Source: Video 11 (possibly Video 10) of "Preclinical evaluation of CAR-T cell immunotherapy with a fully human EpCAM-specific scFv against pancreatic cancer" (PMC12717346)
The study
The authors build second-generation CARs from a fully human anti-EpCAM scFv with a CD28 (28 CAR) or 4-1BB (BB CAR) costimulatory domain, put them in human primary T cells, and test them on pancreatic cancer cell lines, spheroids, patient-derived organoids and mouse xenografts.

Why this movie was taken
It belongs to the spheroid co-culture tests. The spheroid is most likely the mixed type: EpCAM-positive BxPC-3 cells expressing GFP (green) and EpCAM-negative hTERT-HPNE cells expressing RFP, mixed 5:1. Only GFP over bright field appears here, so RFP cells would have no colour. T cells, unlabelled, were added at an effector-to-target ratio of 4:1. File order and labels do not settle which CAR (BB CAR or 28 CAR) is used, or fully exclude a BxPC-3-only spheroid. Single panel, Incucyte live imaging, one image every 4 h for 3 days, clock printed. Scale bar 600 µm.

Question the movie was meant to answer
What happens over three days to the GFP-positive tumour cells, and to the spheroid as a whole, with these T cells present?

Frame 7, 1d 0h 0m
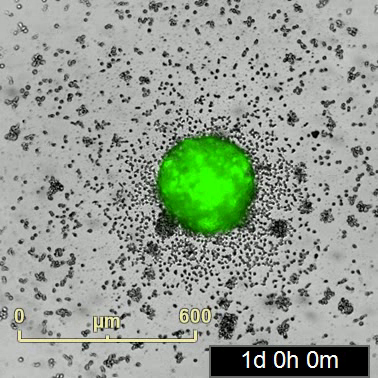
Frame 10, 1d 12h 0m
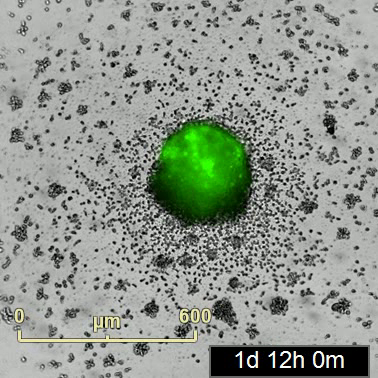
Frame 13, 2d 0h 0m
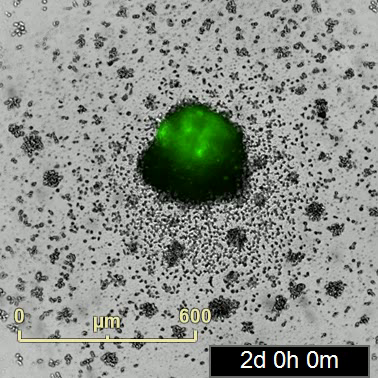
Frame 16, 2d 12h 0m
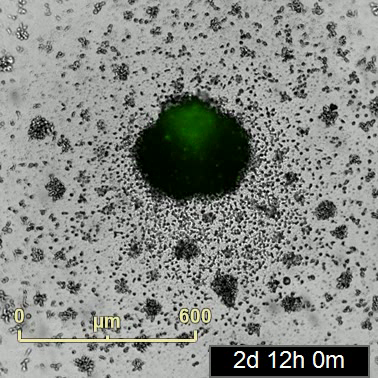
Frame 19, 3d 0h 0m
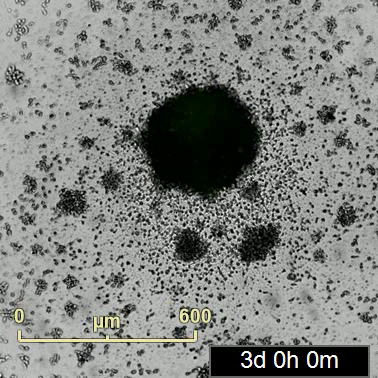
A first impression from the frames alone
GFP loss crosses the tumour as a one-sided front, not a shrinking shell. Frames: dimming begins on the carpet-facing flank at about 20-24 h. That flank is nearly dark by 36 h, about half the spheroid by 48 h, only the far cap glows at 60 h, and a trace remains at 72 h. Small bright landmarks in the cap keep their arrangement through about 48 h, so rotation is a poor explanation. Inference: local T-cell supply, or spread from cell to cell inside the tumour (invading T cells, cytokines, failing neighbours), may limit killing more than depth from the surface does. The far cap also has T cells beside it but holds out about a day longer. Shading by attached cells could produce part of this front.

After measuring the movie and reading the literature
T cells erase a tumour ball from one side
In two of three pure tumour balls filmed with engineered T cells (the third only began that way), the tumour's green signal vanished first on the side facing most of the T cells, and the opposite surface outlasted even the middle; why is not shown.

What is missing comes first. There is no death dye, no labelled T cell and no well where T cells were put on a chosen side, so the cause is inferred. The one between-well check that could be made went against local supply: comparing MOESM10 with MOESM9 sector by sector, differences in T-cell cover and in timing correlate at about +0.4, where supply predicts a negative sign (by hand).

What is seen is firm. CAR-T cells are usually pictured as eating a spheroid evenly from the outside in. In this movie T cells pool under one flank, and that flank loses GFP first, then the centre, then the opposite surface: 28, 42 and 53 h. The dark zone reaches 215 um from the pool side by 56 h against 48 um from the other. Landmarks in the surviving cap hardly turn.

The order repeats in one of two other pure BxPC-3 CAR movies. MOESM9 gives 26, 35 and 44 h; MOESM7 starts one-sided but its core goes last, 17, 28 and 26 h. Both control movies keep a centred signal, and one mixed CAR spheroid has no one-sided offset, although its colours are merged.

Within all three pure wells, sectors with more early T cells dim sooner (r = -0.93, -0.84, -0.53). But most wells share the same pool direction, and their maps predict one another. Fig. 3A adds two 1:1 wells: in one the dark flank follows the pool (lower-left); in the other it is lower-right, then right, and fits only partly.

The leading account is contact-limited killing under uneven supply, at about 65%. Shading by attached T cells surely adds something: one control loses about 30% of its GFP on one rim late on (plot). It is unlikely to explain a fall to a few percent. Spread within the tumour cannot be tested. The weaker asymmetry in the denser well is compatible with a dose effect, but CAR type differs and each condition has one movie.

The stated identity looks wrong: the movie matches BB CAR at 2:1 on a BxPC-3-only spheroid, probably Video 5.

The paper plots totals and shows the asymmetry only as unremarked stills. The nearest opened work reports a live core in a dead periphery; another shows that T-cell number on a spheroid decides its fate. What is left as new is the one-sided order in two of three wells. A short search cannot exclude an earlier report. The practical point, if supply is confirmed, is that off-centre pooling may add well-to-well spread to this assay.

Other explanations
1. Shading by attached T cells (15% as main cause; contribution likely). For: the mass widens from about 350 to 391 um, and in control MOESM8 the east rim falls to about 0.7 and the south to about 0.8 of baseline by 72 h (plot), so local dimming without a CAR does occur. Against: the south rim falls to about 10 of 156 grey levels by 44 h and total GFP to 0.04. No test separates them fully.
2. A fixed image-side factor shared by wells, such as plate tilt moving spheroid and T cells, or oblique viewing (10-15%). For: nearly all opened wells dim from the south and the maps cross-predict. Against: controls stay centred; 28 CAR 1:1 dims from lower-left. Tilt acting through T-cell pooling is the lead explanation, not a rival.
3. Spread inside the tumour (bystander death, cytokines, chemokine swarming): 15-20% as an added contributor; untestable here.
4. Rolling (under 5%): stable cap landmarks, although MOESM7 and MOESM9 matches are weaker, with best angles of 20 and 32 deg in single steps. So rolling is excluded well only in the main movie.
5. A pre-existing weak side (about 3%).

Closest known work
Nearest: PMC8744335 (opened). HER2 CAR-T on 3000-cell BT474 spheroids (12,000 T cells): live core, dead periphery, swelling. Same: killing from the surface inward, with swelling. Left as new: a one-sided order in which the far surface outlasts the core, in 2 of 3 wells.
PMC9166723 (opened): T-cell number on a spheroid controls its fate; feedback recruitment and cooperative killing. Same: local T-cell number matters. Differs: whole-spheroid outcome, in the passages read.
PMC7669268 (opened): CTLs and CAR-T cells swarm via CCL3/CCL4; some tumouroids placed on one side. Differs: recruitment, not a GFP-loss front.
PMC5225319 (opened): simulated killing saturates with CTL and target densities through encounter rates. Differs: no spheroid front.
PMC7423901, PMC8748690 and PMC12289599: search hits only, not opened.

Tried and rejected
Symmetric shell: rejected in MOESM10 and MOESM9, not in MOESM7. Rotation: rejected in MOESM10; weaker in the other two. Static uneven illumination or bleaching: controls brighten and stay centred. Well-specific supply: not established; between-well differences r about +0.4, wrong sign, and cross-well maps predict as well.
Limits: texture vector weak in MOESM7; dark-pixel cover nears saturation there. MOESM13 green includes red; its rims halve at 26-33 h and core at 56 h, shell-like, but this is only qualitative. Frame 20 repeats 19. The MOESM8 printout in a check was cut at 64 h and MOESM13 was lost there; MOESM13 was recovered in a check.
Data note: folders other3 and other6, which I did not open, were already on disk. I displayed them once and excluded them from all counts and conclusions because of the five-movie limit.

